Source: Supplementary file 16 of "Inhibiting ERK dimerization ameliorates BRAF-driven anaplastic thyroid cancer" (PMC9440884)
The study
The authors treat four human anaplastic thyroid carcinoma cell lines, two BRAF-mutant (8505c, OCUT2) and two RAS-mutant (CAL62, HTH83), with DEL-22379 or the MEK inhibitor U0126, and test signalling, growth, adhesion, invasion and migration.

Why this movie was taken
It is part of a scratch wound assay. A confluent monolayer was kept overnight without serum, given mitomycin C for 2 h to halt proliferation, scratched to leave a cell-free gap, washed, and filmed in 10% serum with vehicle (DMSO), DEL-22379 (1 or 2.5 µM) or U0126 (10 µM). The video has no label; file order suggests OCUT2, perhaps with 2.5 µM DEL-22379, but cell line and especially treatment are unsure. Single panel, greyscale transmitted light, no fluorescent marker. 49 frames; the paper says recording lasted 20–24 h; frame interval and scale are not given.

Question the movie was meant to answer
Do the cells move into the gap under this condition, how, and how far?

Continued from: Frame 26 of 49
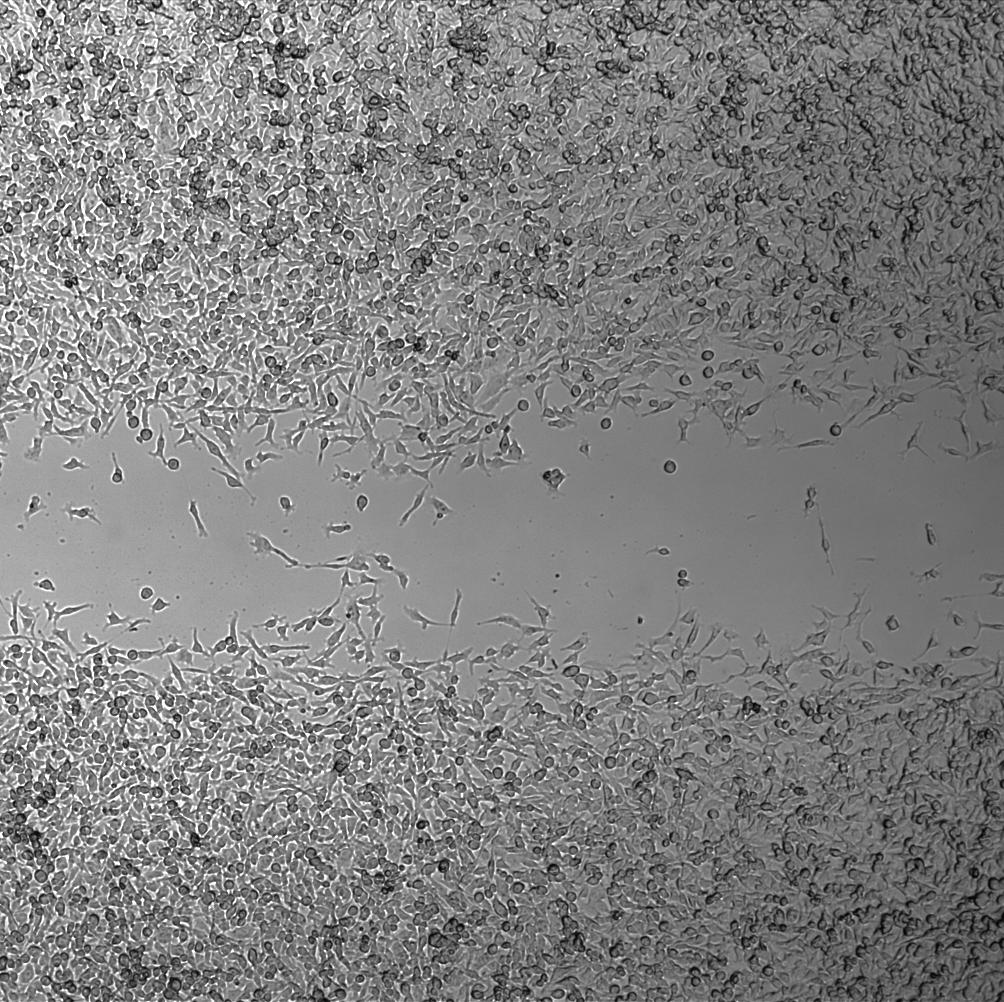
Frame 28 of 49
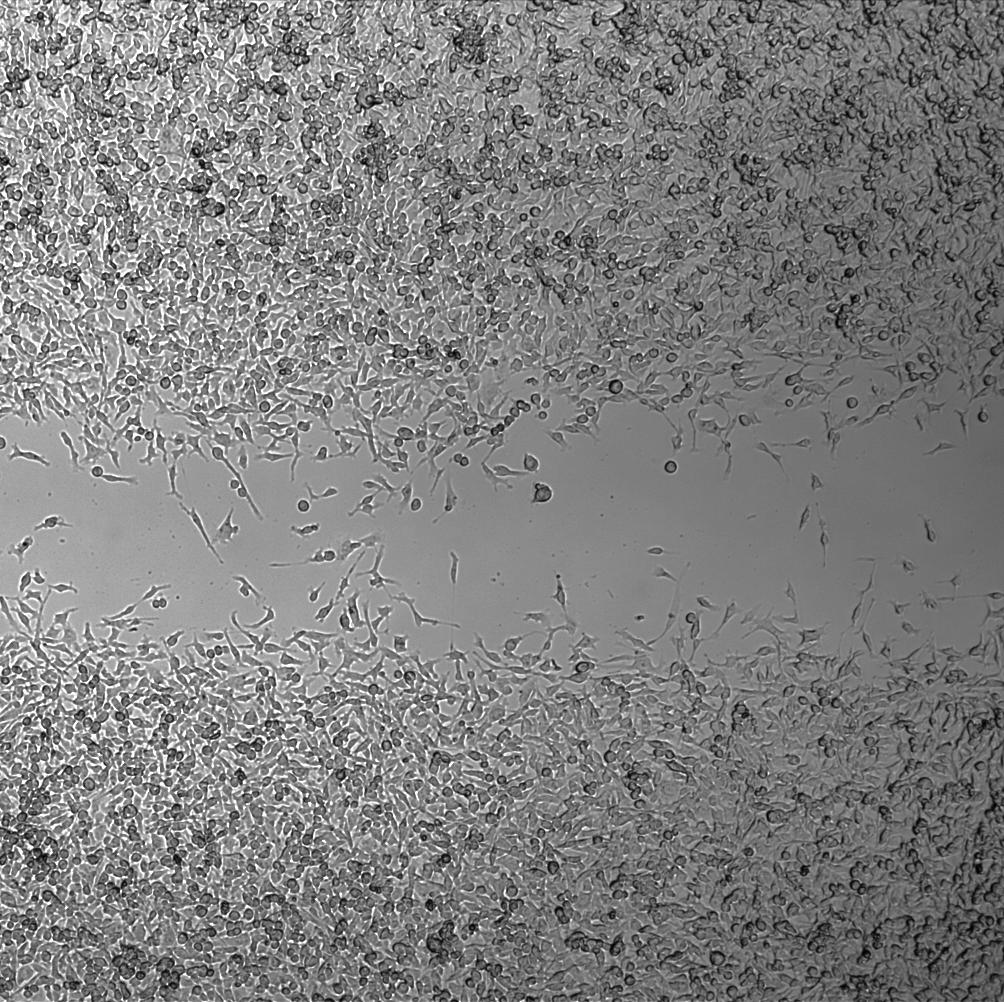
The bank-to-bank connection forms again and fails again. Midway through the interval, two scouts from the denser bank stretch into long spindles and nearly link end to end with the cells lying across the gap. One frame later, the scouts have shortened and the chain has parted. This again favours short-lived contact over stable junctions, through either contact repulsion or protrusions that simply fail to adhere.

One spindle leaving the sparser bank shows the crawling cycle well: it first elongates inward, then its body shifts forward and leaves a hair-thin tail reaching back toward the margin. That tail is probably a retraction fibre, held by old adhesions as myosin pulls the rear in. An isolated spindle from the other side also moves deeper.

Both edges advance slightly, narrowing the gap by under a tenth. More round cells, some in a row, appear along the denser bank's bulge, and the cell carrying the dark body rounds without losing it; detachment, mitosis and early death remain possible.

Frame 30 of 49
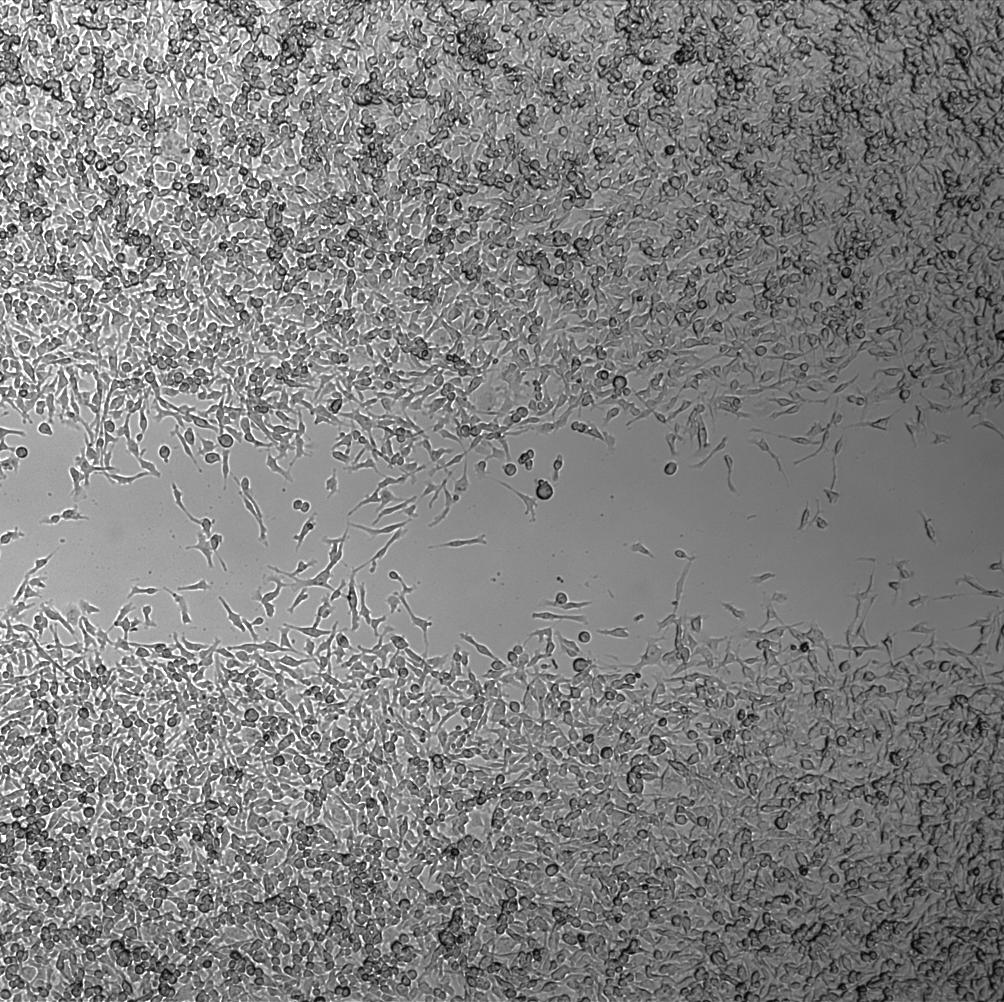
The two fronts link again, this time through a broader stream of cells. The denser bank's bulge sends several roughly parallel, oblique spindles toward the sparser bank's tongue, where cells now touch in a branching group. Contact guidance between neighbours could align them, but earlier links failed, so lasting adhesion is unproven.

One crawling cycle completes: the spindle with the hair-thin tail loses it and becomes compact, then stretches along the gap, almost at right angles to its former path. Rear release probably let a new Rac-driven front form elsewhere.

Rounding again looks mitotic. A round cell near the denser bank stays in place, then becomes a touching round pair. Nearby, another smooth round cell gives way to a group of about three small round bodies, as a tripolar division would look. The cell carrying the dark body stays rounded and becomes unusually large and smooth, with the body still on its edge; a spread neighbour touches it and then separates. Delayed mitosis after mitomycin C damage would explain the large round shape, although detachment or early death is possible.

The margins themselves barely close.

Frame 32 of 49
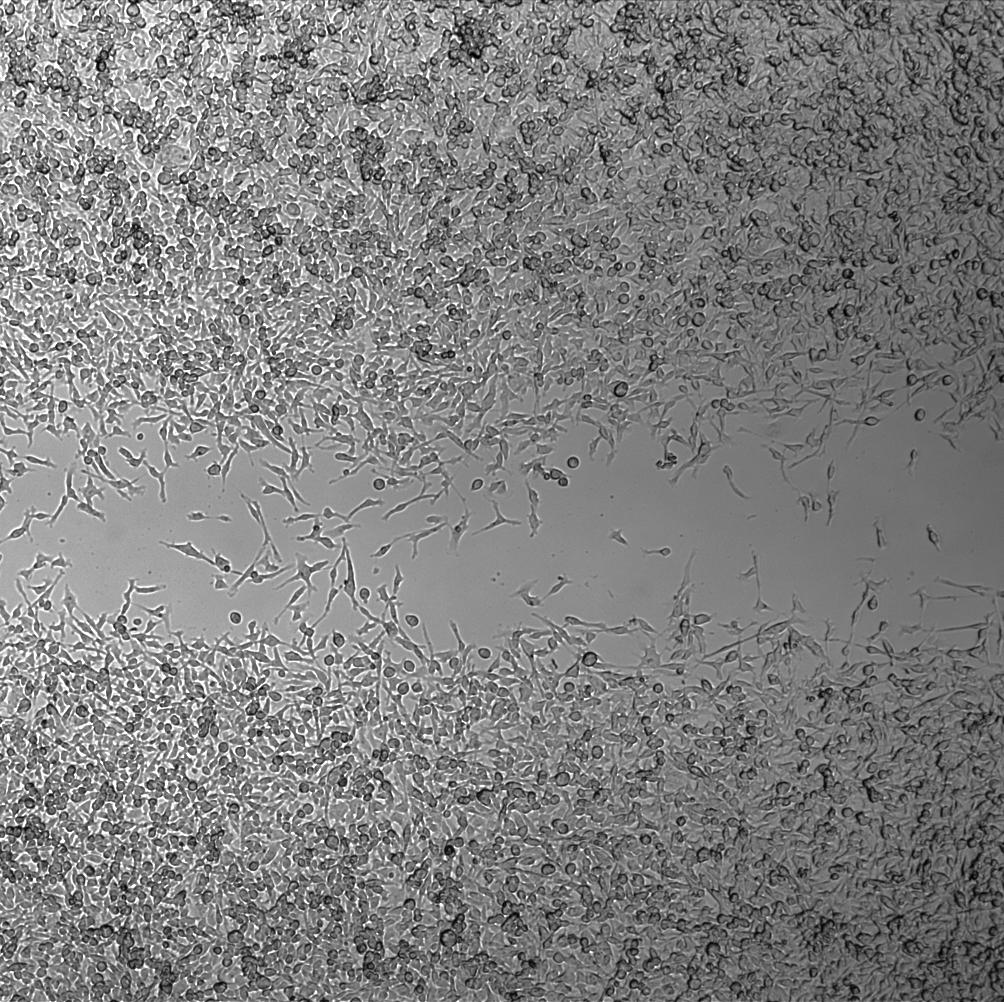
The bank-to-bank stream holds this time while its members change. Spindles keep arriving from the denser bank, cells in the middle turn branched or oblique, and the tongue stays spread across the gap as a loose network with bare substrate between its cells. Constant turnover at this density could maintain a bridge without stable junctions, so lasting adhesion is still unproven. Near one end of the scratch, a second cluster from the denser bank moves out, leaving only a short break before the opposing cells.

Rounding has more than one outcome. The touching round pair in the gap gives way to two short, spreading cells, as daughters would. The unusually large round cell with the dark body is replaced within a frame by a cluster of about five small, smooth round bodies, some of which then lie in a row. Multipolar division of a damaged cell is likely, though apoptotic fragmentation is possible. By contrast, a cell toward the emptier end that had stayed round and motionless for about eight frames (three to four hours) collapses into a ragged cluster of dark bodies. Death after mitotic arrest would fit, and in other cells DNA damage can cause both spindle multipolarity and death in mitosis (PMC10482915). Mitomycin C is the probable source here, but a drug could contribute. More round cells appear along the sparser margin; their fate is open.

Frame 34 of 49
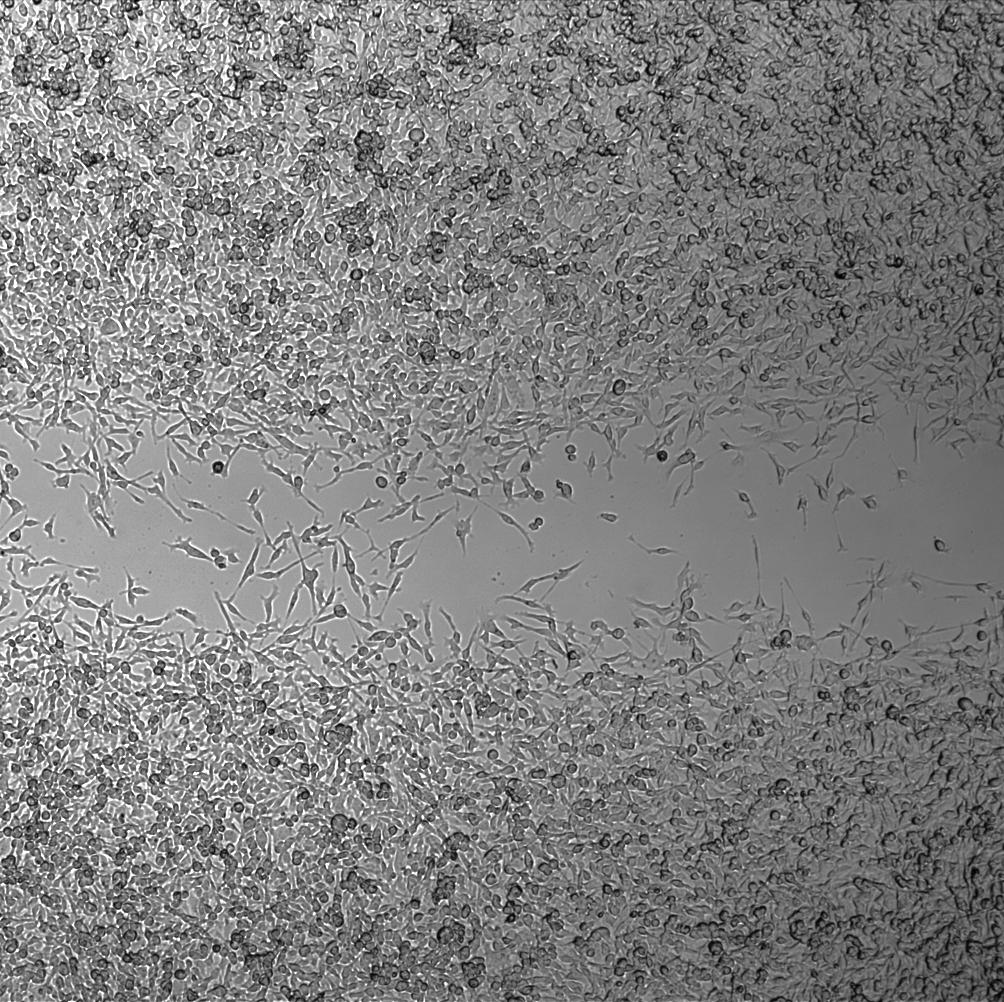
The bank-to-bank bridge is now thickening as well as persisting. More spindles from both sides crowd into it, many pointing obliquely across the gap, yet bare substrate still separates neighbours. Continuous arrival of motile cells probably sustains it, with brief contacts helping to align them; stable junctions are not needed. The second cluster also gains cells and almost meets its opposite neighbours. Away from these two routes, isolated cells stretch and turn but add little closure, so local supply of cells seems to limit filling more than the ability to move.

Round cells continue to have different fates. At the denser bank's edge one stays round for a frame or two, then gives way to a touching pair of smaller cells, again as escaped mitosis would look. One product of the large cell that broke up spreads briefly with dark bodies still attached, so at least part of that cluster was alive, which supports multipolar division. By contrast, the ragged cluster condenses into a compact dark remnant, and another rounded cell becomes dark and rough-edged. Both support cell death, although its cause remains open.

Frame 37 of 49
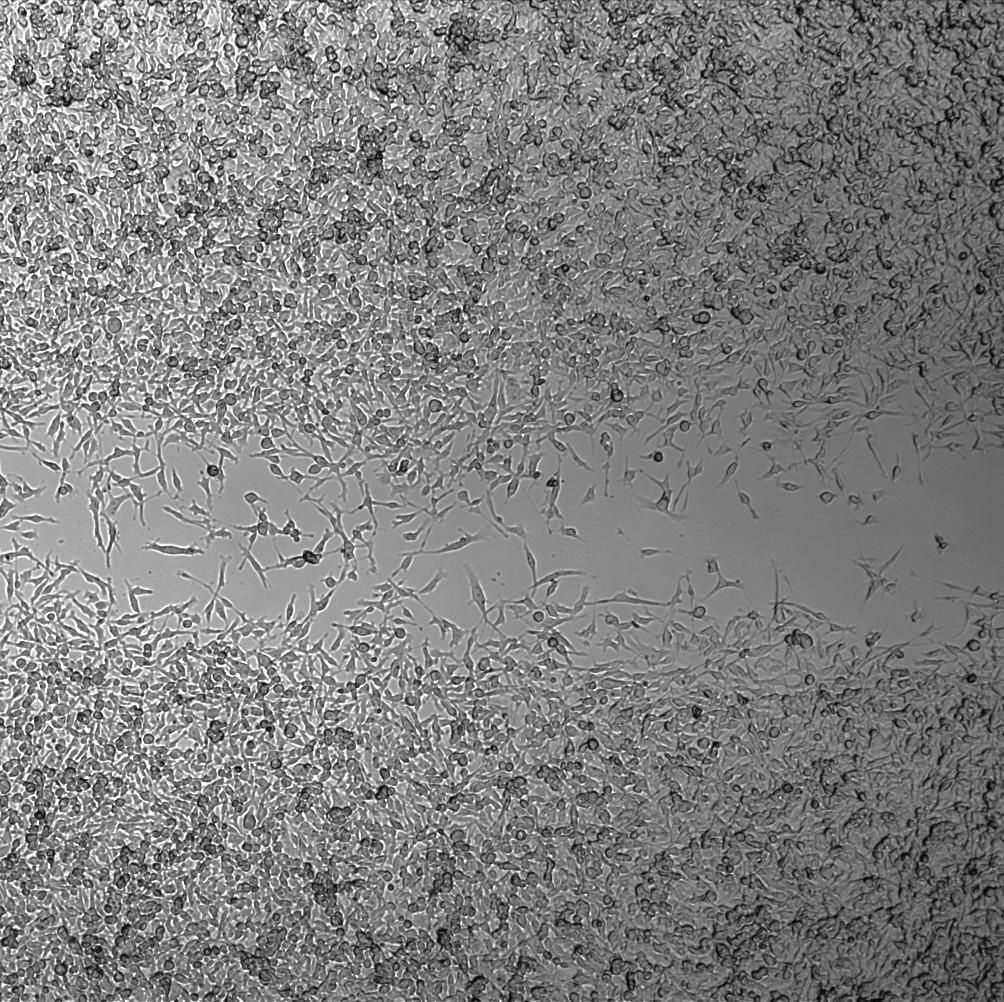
The bridge keeps filling but unevenly. Cells in its original part gather into branched clusters nearer the denser bank and leave somewhat more bare substrate beside the sparser margin. Meanwhile, long spindles from both sides extend into the gap beneath the denser bank's bulge, broadening the loose crossing along the scratch. Local thinning during overall gain again suggests that cell supply and wandering, rather than stable junctions, maintain the link.

A round cell near the denser margin gives way within one frame to a touching pair of smaller cells, another apparent division. A branched cell in the bridge rounds up over two frames into a large round cell, and the next frame shows dark, lobed bodies there instead. That fits apoptosis, but abnormal division is just as possible, given the earlier multipolar-looking break-up.

The margins themselves close only slightly. At the emptier end, single cells leave the denser bank, but a star-shaped group opposite stays put, so the gap remains open.

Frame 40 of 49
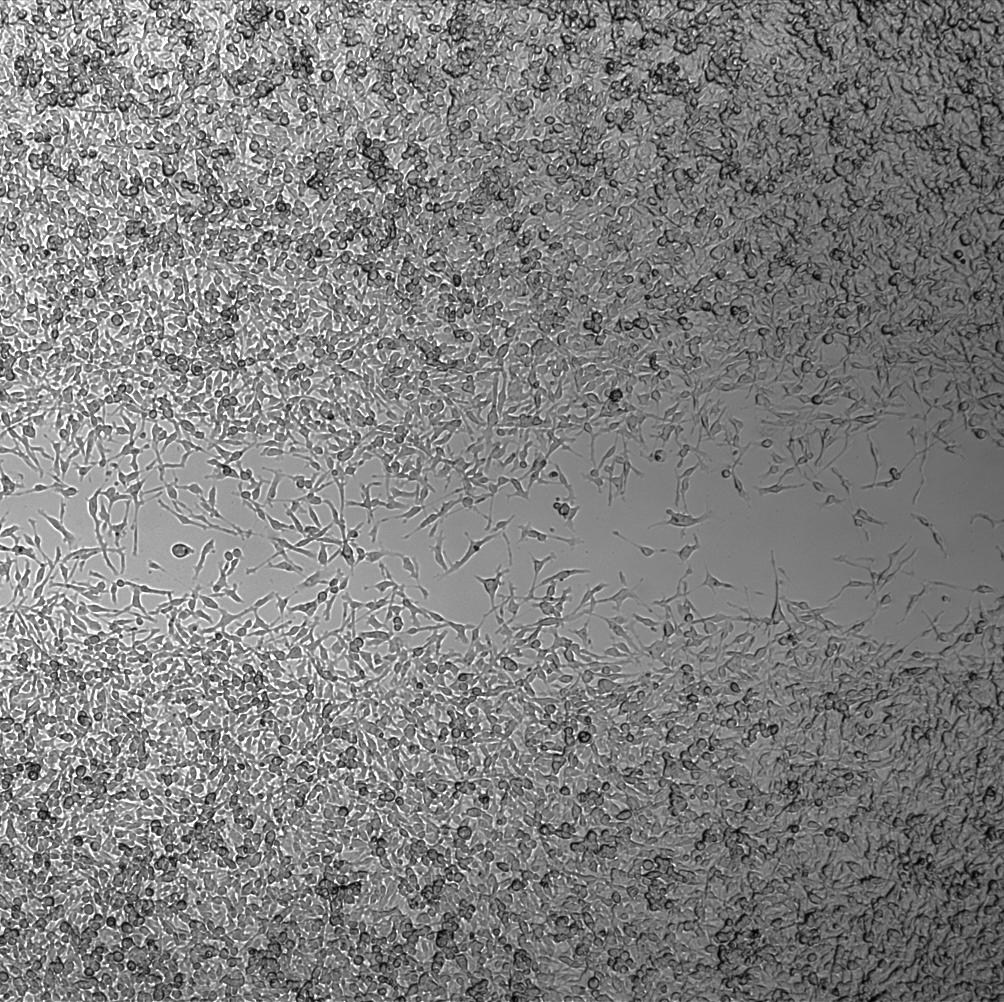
The bridge is filling in from both banks: migrating spindles now crowd the space between the second cluster and the bulge, and cells from the sparser bank move up to meet them, so the two crossings almost merge. The bare strip that had opened beside the sparser margin refills. The cells still form an open mesh with bare substrate between them, which fits continued supply and brief contacts.

Shape cycling continues inside the gap. A teardrop-shaped cell near the denser bank rounds, then gives way to a touching small pair, and a round cell nearer the sparser bank does the same, again as escaped mitosis would look. A long spindle in the gap becomes one large round cell and stays round for the next frame; mitotic rounding is likely, but arrest, perhaps from mitomycin C damage, or detachment is possible. The dark lobed bodies in the bridge persist for one more frame, then spread cells occupy the place, so the bodies either detached as dead remnants or spread again.

At the emptier end, single cells from the denser bank go deeper and more cells appear around the star-shaped group, but the gap stays open.

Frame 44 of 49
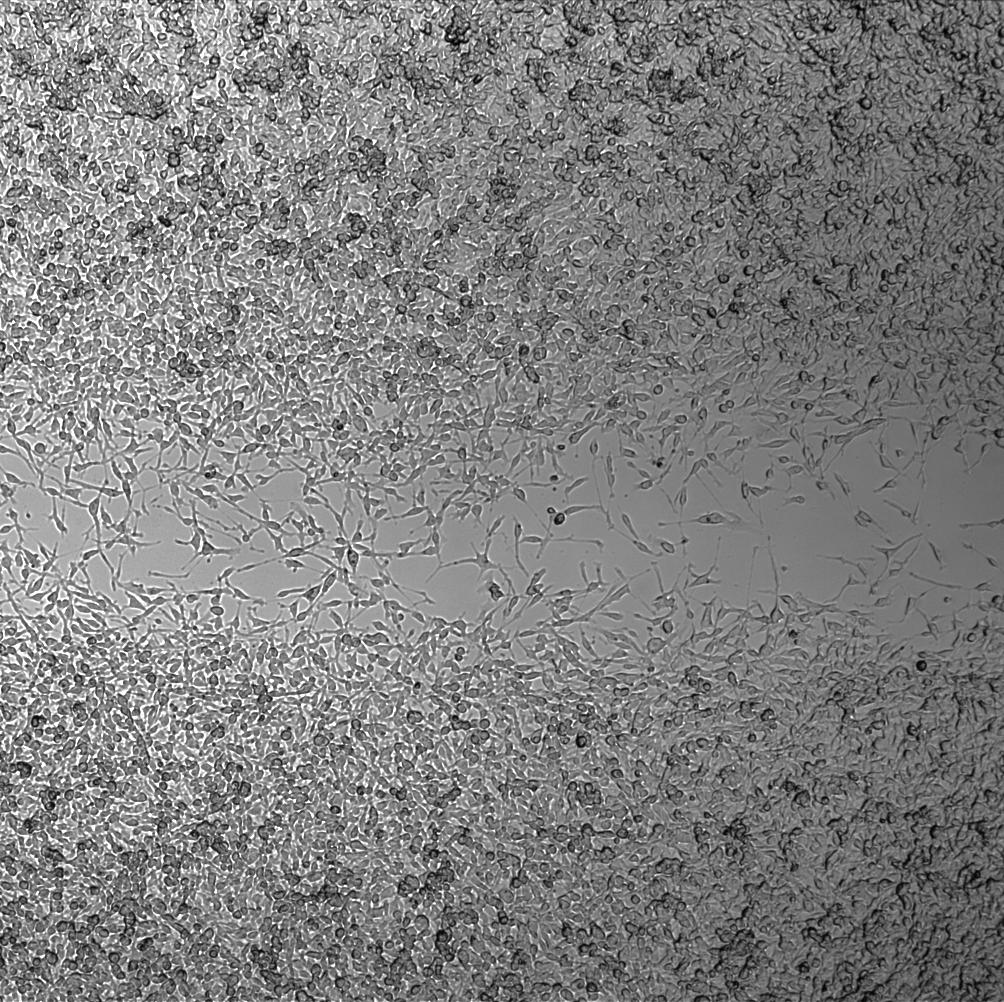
The large round cell in the gap now shows that rounding and lobing need not mean death. It first splits into two rounded parts; a round cell then sits against a spread one, and finally two branched cells in contact lie there. Delayed or abnormal cytokinesis, which could follow mitomycin C damage, would explain this, although one of the two may be a neighbour that moved in. This weakens a reading of the earlier lobed bodies in the bridge as apoptosis. Near the sparser margin, a branched cell becomes large and round, then turns dark and lobed and stays so; its fate is open. By contrast, a dark compact body with a smaller one beside it, probably what is left of a cell that carried dark bodies, now stays in place, which favours death.

The bridge persists as an open mesh, with cells still changing shape and partners, but overall closure is slight. At the emptier end, one sparser-bank cell keeps its body at the margin while a thin process reaches about halfway across the gap. It has held this process for about six frames with little lengthening. Protrusion without enough traction or rear release could leave it there, so protrusion alone does not close the gap.

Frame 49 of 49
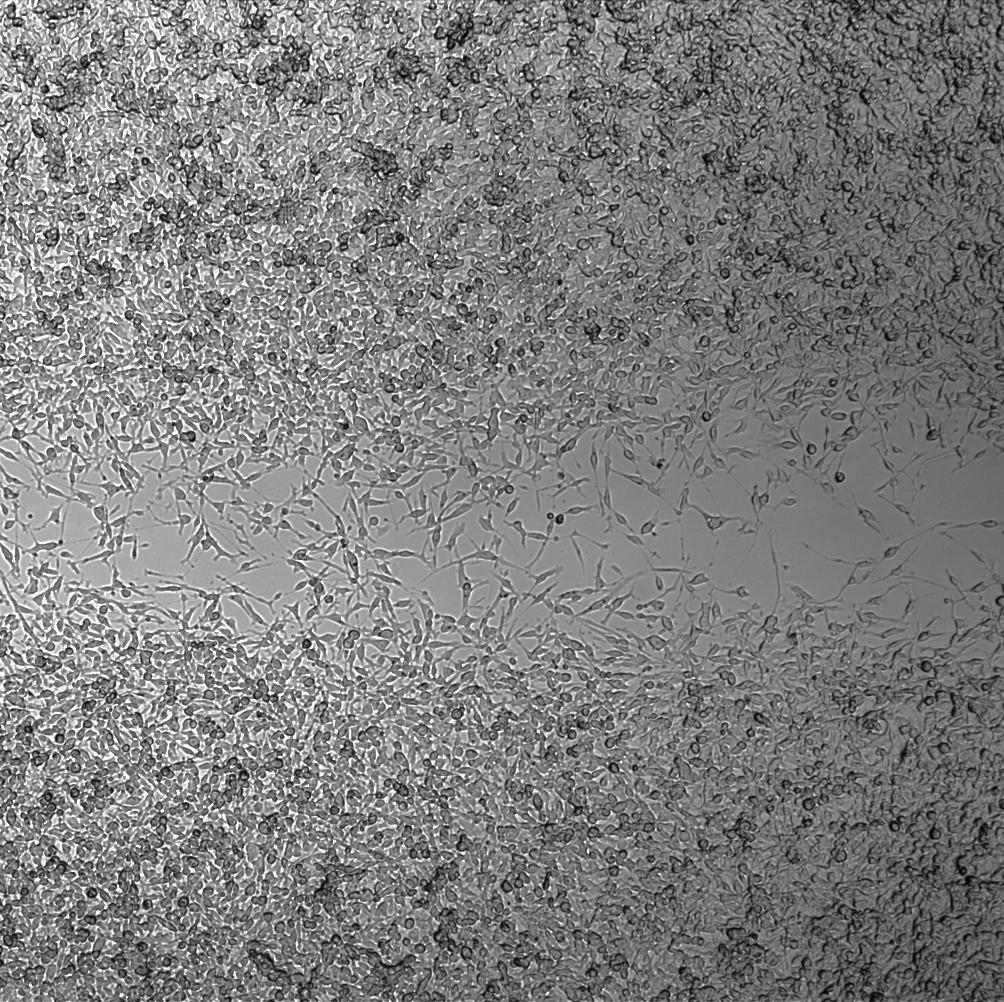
The cells keep crawling as individuals to the end, but their movement remodels the mesh more than it closes the gap. Over these five frames spindles and branched cells crowd the crossings without fusing into a sheet, so the wound is bridged but not sealed. The packed margins are now roughly a third of their original distance apart, and about an eighth of the original wound is still bare, mostly at the emptier end. There, scouts stretch into long spindles and nearly link process to process, while the cell with the far-reaching process still has its body at the margin, supporting weak traction or slow rear release.

Rounding continues near the denser margin there, with unresolved fate. The lobed cell near the sparser margin appears to recover: a broad, thin lamella spreads around its dark centre, and a spread cell then lies there, although a neighbour moving in is possible. The two small dark round bodies in the gap do not move while living cells pass around them, so death is likely. Deeper in the denser bank, clumps of rounded cells shift and compact, probably from crowding.

Any inhibitor present has not abolished migration; slowing cannot be judged without a control.

